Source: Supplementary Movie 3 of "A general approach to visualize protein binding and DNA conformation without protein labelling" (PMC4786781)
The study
The authors tether single DNA molecules by one end to a glass coverslip in a flow cell, stretch them with buffer flow, and add unlabelled DNA-binding proteins from the bacterium Bacillus subtilis. They follow protein binding and DNA shape at the same time by TIRF microscopy. There are no cells.

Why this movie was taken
It tests HBsu, a chromosome-organising protein, at a high concentration (1.6 µM). Each 20-kb double-stranded DNA carries sparse Cy3 dyes, about one per kilobase (white on black). The protein is invisible; Cy3 is designed to get brighter when protein binds close to it, and the length of the streak reports DNA extension. Boxes, described as yellow, mark the molecules analysed. Small spots are sheared DNAs shorter than 20 kb. Single panel, a quarter of the field of view. Images taken at 10 per second; printed clock from -5.0 to 15.0 s, with time zero defined as the start of protein association. Scale bar 5 µm.

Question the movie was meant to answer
When HBsu arrives, do the brightness and length of single DNA molecules change, how, and with what timing?

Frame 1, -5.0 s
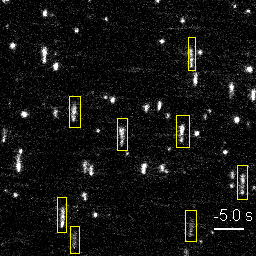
Each streak is a single 20-kb DNA held to the glass by one end and drawn out by buffer flow. The drag on the chain works against its thermal tendency to coil, so its length reports that balance. HBsu is the *B. subtilis* member of the HU family. In other work, HU dimers bind with little sequence preference and bend DNA sharply, which shortens it, though dense coverage by some HU proteins can instead stiffen it. Sparse Cy3 dyes report binding separately: a protein close by hinders the dye's isomerisation, a non-emitting way of losing energy, so it should emit more. At 1.6 µM, the experiment asks whether binding and shape change arise together or in sequence.

Five seconds before association begins, the DNA should be bare, giving the baseline. The eight boxed molecules span roughly 3–4 µm, about half the 6.8 µm contour length of 20 kb B-form DNA, so flow stretches them only partway and leaves room to shorten or lengthen. Their signal is grainy and uneven, as expected from sparse dyes on a fluctuating chain. Two or three boxed DNAs are much fainter, probably carrying fewer active dyes, so each must be compared with its own starting brightness. The compact spots are mostly sheared fragments, too short to report extension well.

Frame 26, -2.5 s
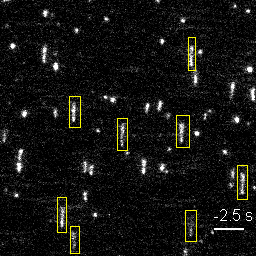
The DNAs remain in their pre-association state, a fluctuating balance between flow drag and entropic recoil, with no sustained brightening or shortening. All eight boxed molecules stay roughly as long and as bright as before, so there is no sign that HBsu has reached them. The stable signal also suggests that Cy3 bleaching is slow over these 2.5 s.

The chains are still moving. In several molecules, one end holds its place while the opposite end shifts by up to about half a micrometre. One boxed DNA briefly tilts and then realigns, pivoting about its steady end. The steady end is probably the glass tether, and the mobile end the free one, where tension is lowest because little DNA lies downstream to be dragged. Grains of signal also appear and fade along the chains, probably from segment motion and photon noise. A real HBsu response must therefore exceed these reversible fluctuations and persist.

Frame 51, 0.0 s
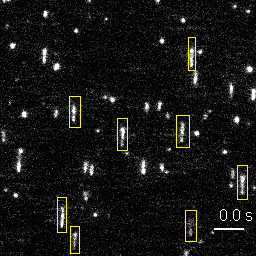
The DNAs reach the defined start of association still in the bare-DNA balance of drag and recoil; neither binding nor compaction is yet clear. Their Cy3 signal shows no shared, sustained rise, so few HBsu molecules can be sitting near dyes. Time zero therefore marks the beginning of association, not a visibly coated state.

At zero, several boxed chains have their free ends drawn in by roughly 0.3–0.7 µm, and one central molecule has its signal gathered toward that end. Others, including the left member of the lower-left pair, keep their length, while its faint right-hand neighbour is shorter. Slack at the low-tension end could produce this by chance, and one boxed DNA has swung its free end sideways and back over the same interval. The first HBsu-induced bends could also shorten DNA here, but a single moment cannot separate the two. If HBsu is responsible, the retraction should persist and spread to all molecules, with Cy3 brightening showing whether binding comes with it.

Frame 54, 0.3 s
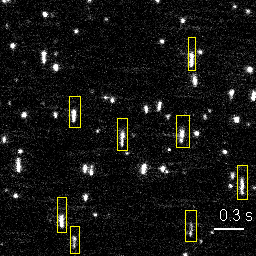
The DNAs have begun a shared compaction, probably as HBsu dimers bind along them and bend them, so that flow can no longer hold each chain as extended. All eight boxed molecules are shorter, most going from about 3–3.5 µm to 2.2–2.8 µm, as their free ends draw steadily toward fixed tethers. The left member of the lower-left pair, still extended at zero, has lost over a micrometre, and several unboxed DNAs shorten too. The retraction seen at zero has therefore persisted and spread, making chance slack unlikely. A drop in flow could also relax all the chains together, so sustained shortening is still needed to exclude it.

Several streaks also have brighter Cy3 signal per unit length, but packing the same dyes into less length would do this without binding: the summed signal of the brighter chains, which the display partly clips, has hardly changed. The two faint chains and the compact fragments are better guides, and their summed Cy3 is already about 1.2-fold and 1.4-fold above baseline. Some HBsu has therefore probably reached the dyes as shortening starts. Shortening remains the larger early response.

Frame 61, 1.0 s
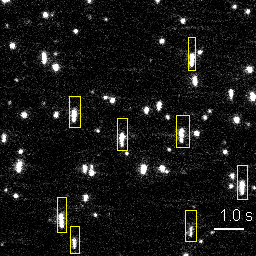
The DNAs have just passed their most compact state and are starting to re-extend, while HBsu probably keeps loading onto them. Compaction continued after 0.3 s and peaked at about 0.6–0.7 s, when the boxed chains averaged about 2.2 µm, roughly two-thirds of their bare length. Seven of the eight have since let their free ends out by about 0.1–0.4 µm; only the faint lower-right chain is still at its shortest. The shortest state therefore lasted only a few tenths of a second.

Cy3 rises through this turn. The faint boxed chains and compact fragments, least affected by display clipping, now give about 1.7–1.8 times their starting signal. Packing dyes closer cannot easily explain that in compact fragments, so dye enhancement by nearby HBsu is better supported. A drop in flow also fits less well, because it would not by itself brighten Cy3.

At the length minimum, the fragments had made only about 60% of this brightening. Probably the chain is most compact while HBsu is still filling in, when bound dimers act as flexible bends, and further loading already begins to undo the compaction.

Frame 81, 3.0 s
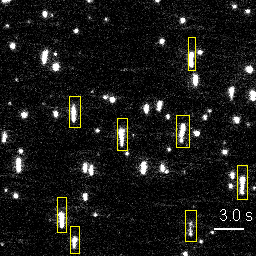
The DNAs continue to re-extend, so the compact state was transient, and they do so with HBsu still bound. All eight boxed molecules lengthen as their free ends move away from steady tethers. The central, centre-right and right-edge chains go from about 2.5 to 3.2–3.3 µm, while the uppermost, the left and the left member of the lower-left pair gain about 0.4–0.5 µm and its right-hand neighbour only about 0.2 µm. The change builds over two seconds, more slowly than compaction, with fluctuations superimposed, and several longer unboxed DNAs share it.

HBsu falling off would also relax the bends, but Cy3 signal should then drop. Instead it stays high: the faint boxed chains creep from about 1.7 to 1.8 times baseline, and compact fragments stay near 1.85 times. Most dyes therefore had HBsu nearby before the chains recovered, so re-extension probably reflects the last dimers filling gaps or bound dimers rearranging. In other work, HU compacts DNA most at intermediate concentration and lets it extend again at higher concentration, where it is thought to form filaments (PMC7765392). A rise in flow could also contribute, though it would not explain sustained Cy3 brightness.

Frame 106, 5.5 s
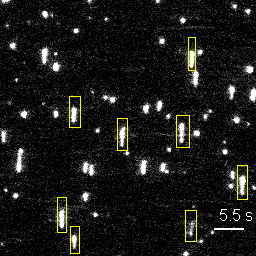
The DNAs have mostly reached a slow, fluctuating plateau after re-extension, so HBsu binding is probably approaching a balance with release, or the bound dimers are rearranging with little net effect on length. Central, centre-right and right-edge molecules keep lengths of about 3.1–3.4 µm, near the bare-DNA range. The uppermost and the left member of the lower-left pair still gain only 0.1–0.3 µm, and an unboxed DNA just upstream of the uppermost tether lengthens more clearly, by about 0.5 µm, so re-extension is not finished everywhere. The left boxed chain ends about 0.5 µm shorter, probably a thermal retraction, since the others do not share it and it re-extends and retracts within tenths of a second.

Cy3 brightness holds in most boxed chains, which argues against wholesale HBsu loss. The faintest boxed chain, which the display barely clips, shows no clear further rise, so little more HBsu is probably arriving near the dyes. Near-baseline length with Cy3 still enhanced therefore suggests protein-covered DNA whose bends no longer compact it effectively.

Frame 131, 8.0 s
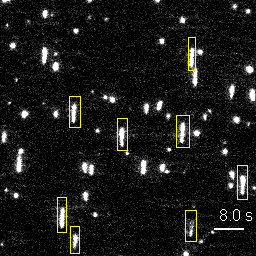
The DNAs are finishing their slow re-extension, so HBsu-covered chains are approaching a steady length at which drag, residual bending and chain stiffness balance. The uppermost chain is the main one still catching up, gaining about 0.3 µm to reach about 3.4 µm, while the left member of the lower-left pair gains only about 0.1 µm; their tethered ends stay put. Central, centre-right and right-edge chains hold within about 0.2 µm. The left chain regains about 0.5 µm, supporting thermal retraction as the cause of its momentary shortening. The unboxed DNA near the uppermost tether also lengthens by about 0.3 µm, to about 2.9 µm, which is beyond its own bare length of about 2.4 µm. It is the clearest case of HBsu leaving a DNA more extended than before, as stiffening would do.

The chains remain flexible: the centre-right one tilts and realigns. Most keep strong Cy3 signal at near-bare length, which again argues against wholesale HBsu release. Slow, uneven recovery probably reflects gradual filling or rearrangement of dimers, with thermal motion adding to the differences, though length cannot distinguish these.

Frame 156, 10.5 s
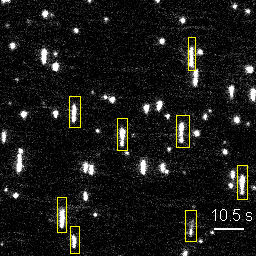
The DNAs have reached a steady state: over these 2.5 s neither length nor Cy3 brightness shows a shared trend, so HBsu binding and release, drag and chain stiffness are now probably in balance. The uppermost, left, central, centre-right and right-edge molecules hold about 3.2–3.5 µm, near their bare-DNA range. The uppermost chain and the left member of the lower-left pair stop lengthening, so their late catch-up is over. The two faint chains level off about 10–15% below their own bare lengths, so recovery is not complete in every molecule. The remaining movements, such as the centre-right chain's small tilts, come and go and look thermal.

Cy3 stays bright in most boxed chains, arguing against net HBsu loss or heavy bleaching. The compact state was therefore a brief phase of loading, while the persistent state is probably HBsu-covered DNA that flow extends almost like bare DNA. A steady signal cannot tell whether individual dimers stay put or exchange with those in solution.

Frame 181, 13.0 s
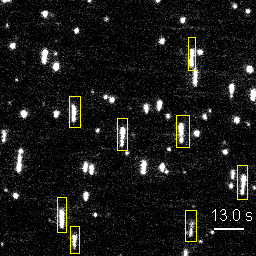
The HBsu-covered DNAs stay in steady state, with no shared change in length or Cy3 brightness. The left, central, centre-right and right-edge chains keep their 3.2–3.5 µm lengths. The uppermost is momentarily about 0.2–0.3 µm shorter, but its average length is unchanged, so this is probably thermal retraction of its free end. The plateau has now lasted about 5 s, far longer than the sub-second compaction, which makes a second round of compaction at this protein concentration unlikely.

The centre-right chain still tilts about its tethered end and realigns within about half a second, so bound HBsu has not locked the DNA into a rigid rod. A much stiffer filament should also be drawn out clearly beyond bare-DNA length, and none of the boxed chains is, although the unboxed DNA upstream of the uppermost tether still exceeds its bare length. Residual bending and crowding-induced stiffening therefore probably offset each other in most chains. Sustained Cy3 signal argues against net HBsu loss, and the faint chains, where clipping matters less, also hold steady.

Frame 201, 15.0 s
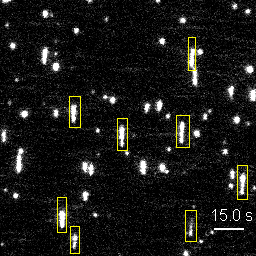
The HBsu-covered DNAs remain in steady state to the end of the movie, so the plateau has now lasted about 7 s. The central and centre-right chains end slightly longer, by about 0.2 µm, while the left member of the lower-left pair ends about 0.2–0.3 µm shorter. These opposite changes, with tethered ends fixed, fit thermal motion. The centre-right chain still tilts and realigns, so it remains flexible. The right member of the lower-left pair looks patchier in the final moment, but its summed Cy3 is unchanged, so there is no sign of HBsu loss from it or from the other chains.

Overall, arriving HBsu compacts DNA to about two-thirds of its length by 0.6–0.7 s. Cy3 brightening starts alongside but lags, nearing its plateau at about 1–2 s, and the chains re-extend over roughly 8 s while still bright, most to within about 10% of bare length. Sparse dimers probably compact DNA by bending it, whereas crowded ones probably offset that bending. Exchange of dimers, and how tightly they hold, would need a protein washout to test.

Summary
Each 20-kb DNA is held by one end, and its length reflects flow drag working against thermal recoil, along with any bends or stiffening from HBsu. Cy3 brightness separately reports protein near the dyes. From -5 s to just before zero, the bare chains fluctuate around 3–4 µm without a shared trend. Around 0 s some free ends draw in, by 0.3 s all eight boxed DNAs have shortened, and at 0.6–0.7 s they reach their most compact state, about 2.2 µm or two-thirds of bare length. By 1.0 s most are already re-extending. Cy3 begins to rise with the shortening but lags it: faint chains and compact fragments, least affected by display clipping, reach about 1.7–1.8 times baseline by 1.0 s and then almost level off. Most chains are near 3.1–3.4 µm by 5.5 s, and the slowest bright ones catch up by about 8 s. From then to 15 s, length and brightness only fluctuate. HBsu dimers probably compact DNA by bending it while sparse, then offset those bends as they crowd, through stiffening or rearrangement. The movie does not show the protein's arrangement, so this mechanism is inferred. It fits other work in which HU compacts DNA most at about 150 nM and shifts toward extended filaments at higher concentration (PMC7765392).

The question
Both change. Length responds in two phases: rapid shortening (-5.0 against 0.3 s, deepest at 0.6–0.7 s), then slower re-extension (1.0, 3.0, 5.5 and 8.0 s) to near-baseline length. Cy3 brightness rises mostly within the first second and stays high (3.0, 10.5 and 15.0 s). High brightness during re-extension argues that the chains lengthen with HBsu still bound, rather than by losing it.

As for timing, shortening is half complete at about 0.2–0.3 s and brightening at about 0.4–0.7 s, so the most compact state comes before binding near the dyes is complete. Which starts first is not resolved, because both begin within about 0.2 s, and clipping of the brighter chains hides their true fold rise. There is no buffer-only control, so a flow disturbance could contribute. In the companion movie of Spo0J R82A, however, Cy3 rises about 2.5-fold without clear shortening, so protein arrival alone need not compact DNA. The washout movie of these same DNAs supports the sparse-bend model: as HBsu leaves, they first shorten further, then extend.

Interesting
First, the DNAs re-extend at different rates. At 3.0 s the centre-right chain is back to about 94% of its bare length, the uppermost and the left member of the lower-left pair to about 85%, and its faint right-hand neighbour to about 75%. The two faint chains end 10–15% short. Loading or dimer rearrangement may differ between molecules; thermal motion could explain some of this. Confidence is moderate. Longer traces at several HBsu concentrations would test it.

Second, the unboxed DNA just upstream of the uppermost tether goes from about 2.4 µm bare to about 2.9 µm from 8 s on. Other unboxed DNAs gain little. HBsu-covered DNA may be stiffer than bare DNA, which would show most where drag is weak. Confidence is low, since brighter Cy3 makes faint free ends easier to see. Varying flow and measuring length at matched brightness would help.

Third, the faint lower-right DNA still looks dim at the end, yet its summed Cy3 rises about 1.9-fold, at least as much as the brighter chains appear to. It probably carries fewer active dyes that respond normally, while the brighter chains' fold rise is underestimated by the clipped display. Confidence is moderate. Counting dyes by stepwise bleaching in unclipped data would test this.

